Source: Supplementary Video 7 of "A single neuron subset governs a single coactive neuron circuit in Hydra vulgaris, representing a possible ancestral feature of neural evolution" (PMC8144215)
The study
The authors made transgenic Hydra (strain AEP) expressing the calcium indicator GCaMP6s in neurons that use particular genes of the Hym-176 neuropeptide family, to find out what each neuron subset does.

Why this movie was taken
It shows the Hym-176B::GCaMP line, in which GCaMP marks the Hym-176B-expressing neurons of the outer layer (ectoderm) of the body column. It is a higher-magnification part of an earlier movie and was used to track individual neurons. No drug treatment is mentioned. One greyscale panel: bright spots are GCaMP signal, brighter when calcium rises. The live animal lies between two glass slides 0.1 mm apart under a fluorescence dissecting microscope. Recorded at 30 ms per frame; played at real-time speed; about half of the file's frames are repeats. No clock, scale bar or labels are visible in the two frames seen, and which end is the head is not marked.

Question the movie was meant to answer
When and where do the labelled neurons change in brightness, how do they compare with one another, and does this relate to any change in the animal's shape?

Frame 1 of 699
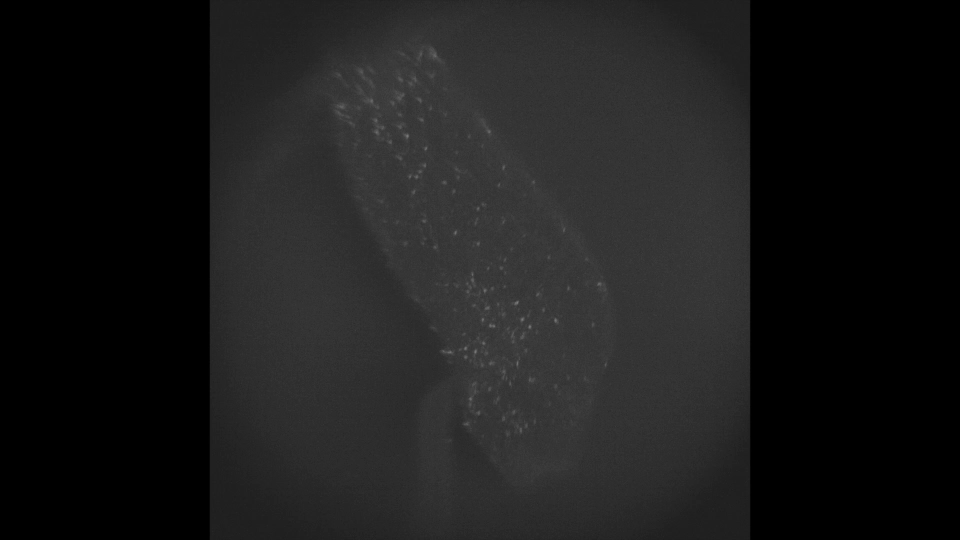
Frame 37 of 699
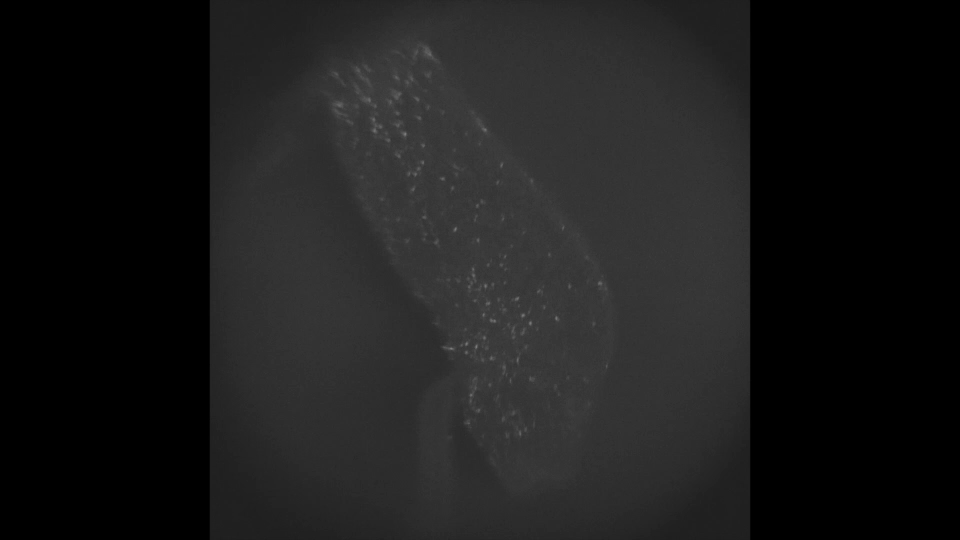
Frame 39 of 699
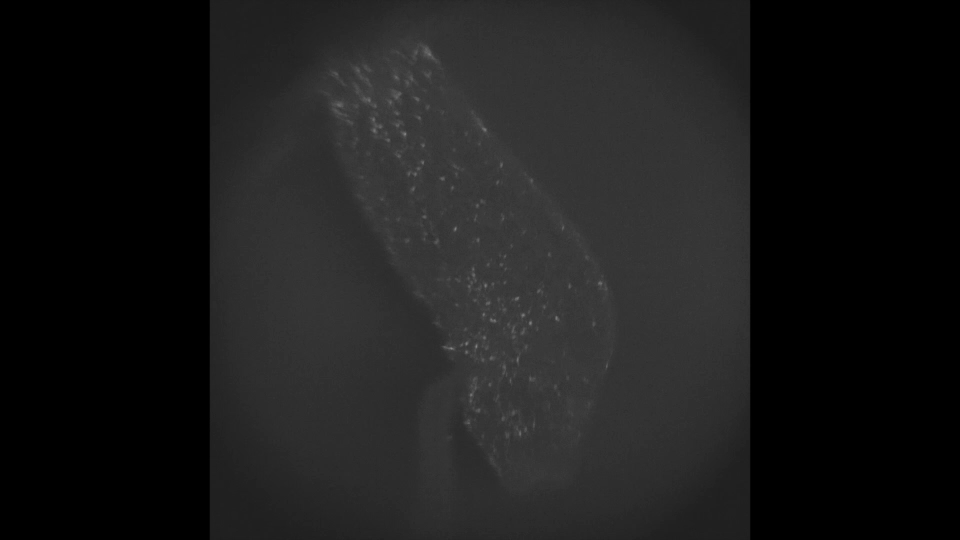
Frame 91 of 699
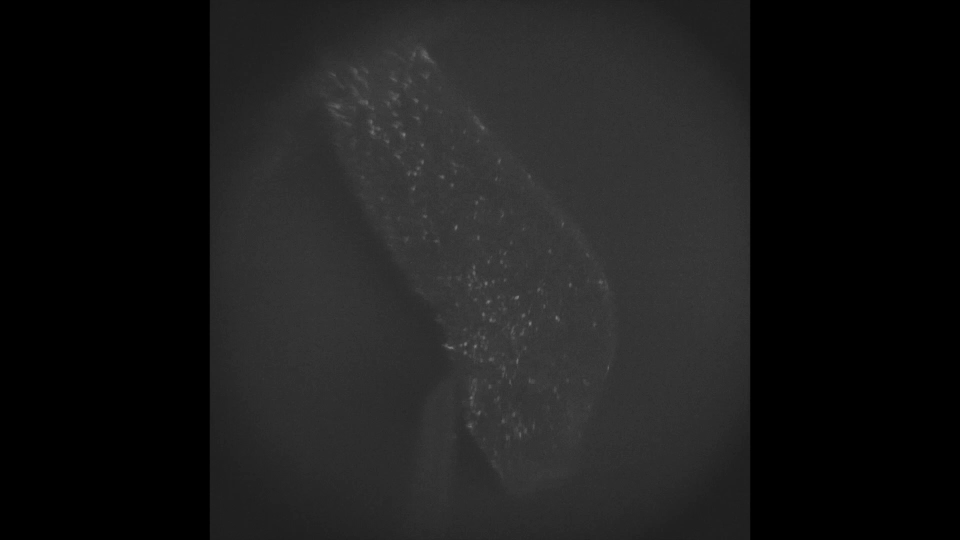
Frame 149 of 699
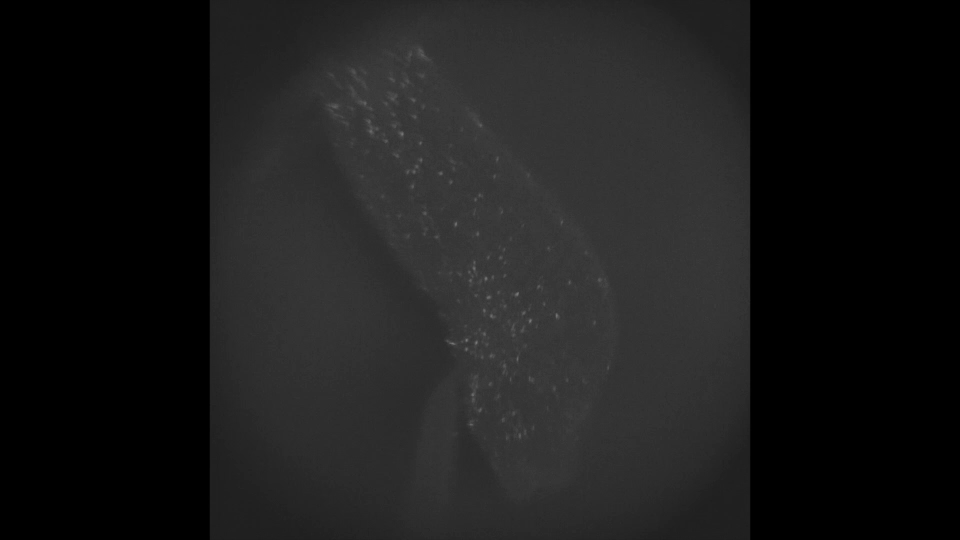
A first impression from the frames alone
A synchronous neural signal accompanies opposite strain in the two halves of the body. Seen: labelled neurons in both halves brighten within about one exposure of each other. Yet the head-ward half compresses after every pulse and ends about 15% shorter, while the foot-ward half ends about 26% longer and narrower and its initially tight neuron patch spreads out. Net length grows only about 3%. Inference: the shared command may be read out differently along the body (neuromuscular coupling, muscle tone, unlabelled circuits). Alternatively, head-ward shortening may push gastric fluid foot-ward and inflate or extend that half. Total length hides this internal redistribution.

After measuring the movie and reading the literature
Hydra's foot half re-extends while head half shortens
In one Hydra coming out of a bout of contractions, the head-ward half shortens while the foot-ward half stretches, yet at each of seven shared nerve pulses the lengthening of both ends slowed or reversed, so the two ends do not respond to the pulse in opposite directions.

Hydra shortens in bursts: neurons of the body column fire together and the column contracts. The first reader saw the two halves drift apart in length although their neurons fire together.

The cause is untested here: one neuron type is labelled, muscle and fluid volume were not measured, and there is one animal with no independent repeat.

The observation holds. With 129 of 241 neuron cell bodies followed as tissue landmarks, the head half ends at 0.85 of its starting length, the foot half at 1.31, and the total at 1.04. Stretch grades from 0.72 at the neck to 1.45 near the foot. Calcium rises in the halves agree within about 66 ms at four of four pulses. Tilt is unlikely, since it would need more height than the 0.1 mm gap offers (my estimate), but foot spots blur slightly.

The suggested reason is partly right. If the pulse were read with opposite sign at the two ends, their rates should change in opposite directions. Instead, in the longer Video 2 of the same animal, extension slows or reverses at seven of seven pulses in the neck, the upper column and the distal foot. Head and foot rates correlate at +0.62.

Several measurements limit this. After four of four pulses in Video 7 the foot half as a whole is still lengthening while the head half shortens; only its speed drops. The foot half does 73% of its lengthening outside post-pulse windows that leave 66% of the time, which is little more than proportional. The zones differ: the distal foot does 96% outside, the mid-foot only 29%. In Video 2 the middle is mixed, and the neck and upper column are not extreme in the shift test. So fluid shift or pulling by neighbours may act in the middle.

Video 2 gives the setting. The clip is the tail of a burst and starts with a retracted foot. Both halves first re-extend; then the upper column turns to shortening while the foot continues. Staggered recovery braked by each pulse is my preferred account, at about 0.6.

The paper's length trace for this movie uses cells 3 and 150, and cell 150 is not the lowest, so the foot is mostly left out. The paper does show body and foot lengths diverging in another animal and blames attachment; other work links separate neurons to contraction and elongation. What is left is a modest new case. A useful test is regional strain with muscle calcium in unattached animals through recovery.

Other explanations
1. Regional difference in read-out of the pulse (0.2). For: after pulses the head half is shortening and the foot half still lengthening at 4 of 4; mid-foot rises at 3 of 4. Against opposite sign at the two ends: neck, upper column and distal foot all slow at 7 of 7. A difference in strength or in the middle zone is not excluded.
2. Gastric fluid pushed foot-ward (0.15 as main cause). For: hull area head -13%, foot +11%; 71% of mid-foot elongation lies in post-pulse windows. Against: only 4% of distal-foot elongation does; foot half narrows; rates correlate at +0.62. Volume untested.
3. Ends held by the glass, so one half pulls the other (can coexist). For: total length nearly constant; the mid marker moves about 36 px head-ward while the end markers move 1-6 px along the image vertical. Against: fixed ends force opposite rate changes; the total rate instead falls at 4 of 4 pulses.
4. Tilt or rolling (0.05). Against: a stretch of 1.45 needs about 200 micrometres of height in a 100 micrometre gap (my estimate from the Figure 1C bar). Spot blur is nearly stable at head and middle but drifts at the foot, 0.596 to 0.643, so some focus change there is possible. No side view.
5. Tracking error: every Video 2 frame, retracked with 191 spots, gives the same pattern, but it is the same recording.

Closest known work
PMC8144215 (source, opened): nearest. Figure 4A, same: body and foot lengths diverge despite synchronous spikes. Differs: contracting phase, double transgenic line, foot rebounds after spikes; here the distal foot extends before pulses and slows at them.
PMC7452734 (opened, selected passages): contraction-burst neurons linked to contraction, RP1 to elongation, in a spontaneous elongation-contraction cycle. Fits pulse plus background elongation; no regional strain in the passages read.
PMC8324302 (opened, selected passages): oral and aboral networks differ; mid-body relatively stationary while ends move. No pulse-by-pulse axial strain in the passages read.
PMC11452936, PMC3882753: search abstracts only.
Left as new: an axial strain map through burst recovery in one animal, with end and middle zones responding differently in time.

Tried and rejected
- Opposite pulse response at the two ends: rejected by event-aligned rates. Not rejected: the halves do move oppositely after pulses in Video 7, 4 of 4.
- My own earlier claim that most foot-half stretching is between pulses: dropped for the whole half (73% in 66% of the time); kept only for the distal foot (96%).
- Every-second-frame sampling as a cause: all Video 2 frames agree.
- Gross defocus as a cause: blur nearly stable at head and middle, slight drift at the foot.
- Mid-foot rise at pulses: weak; absent in Video 2 (200-260, mean -0.16 %/s).
- Searches for regional strain maps in Hydra found no match; published whole-body biomechanical models did not come up, so absence from print is not shown.

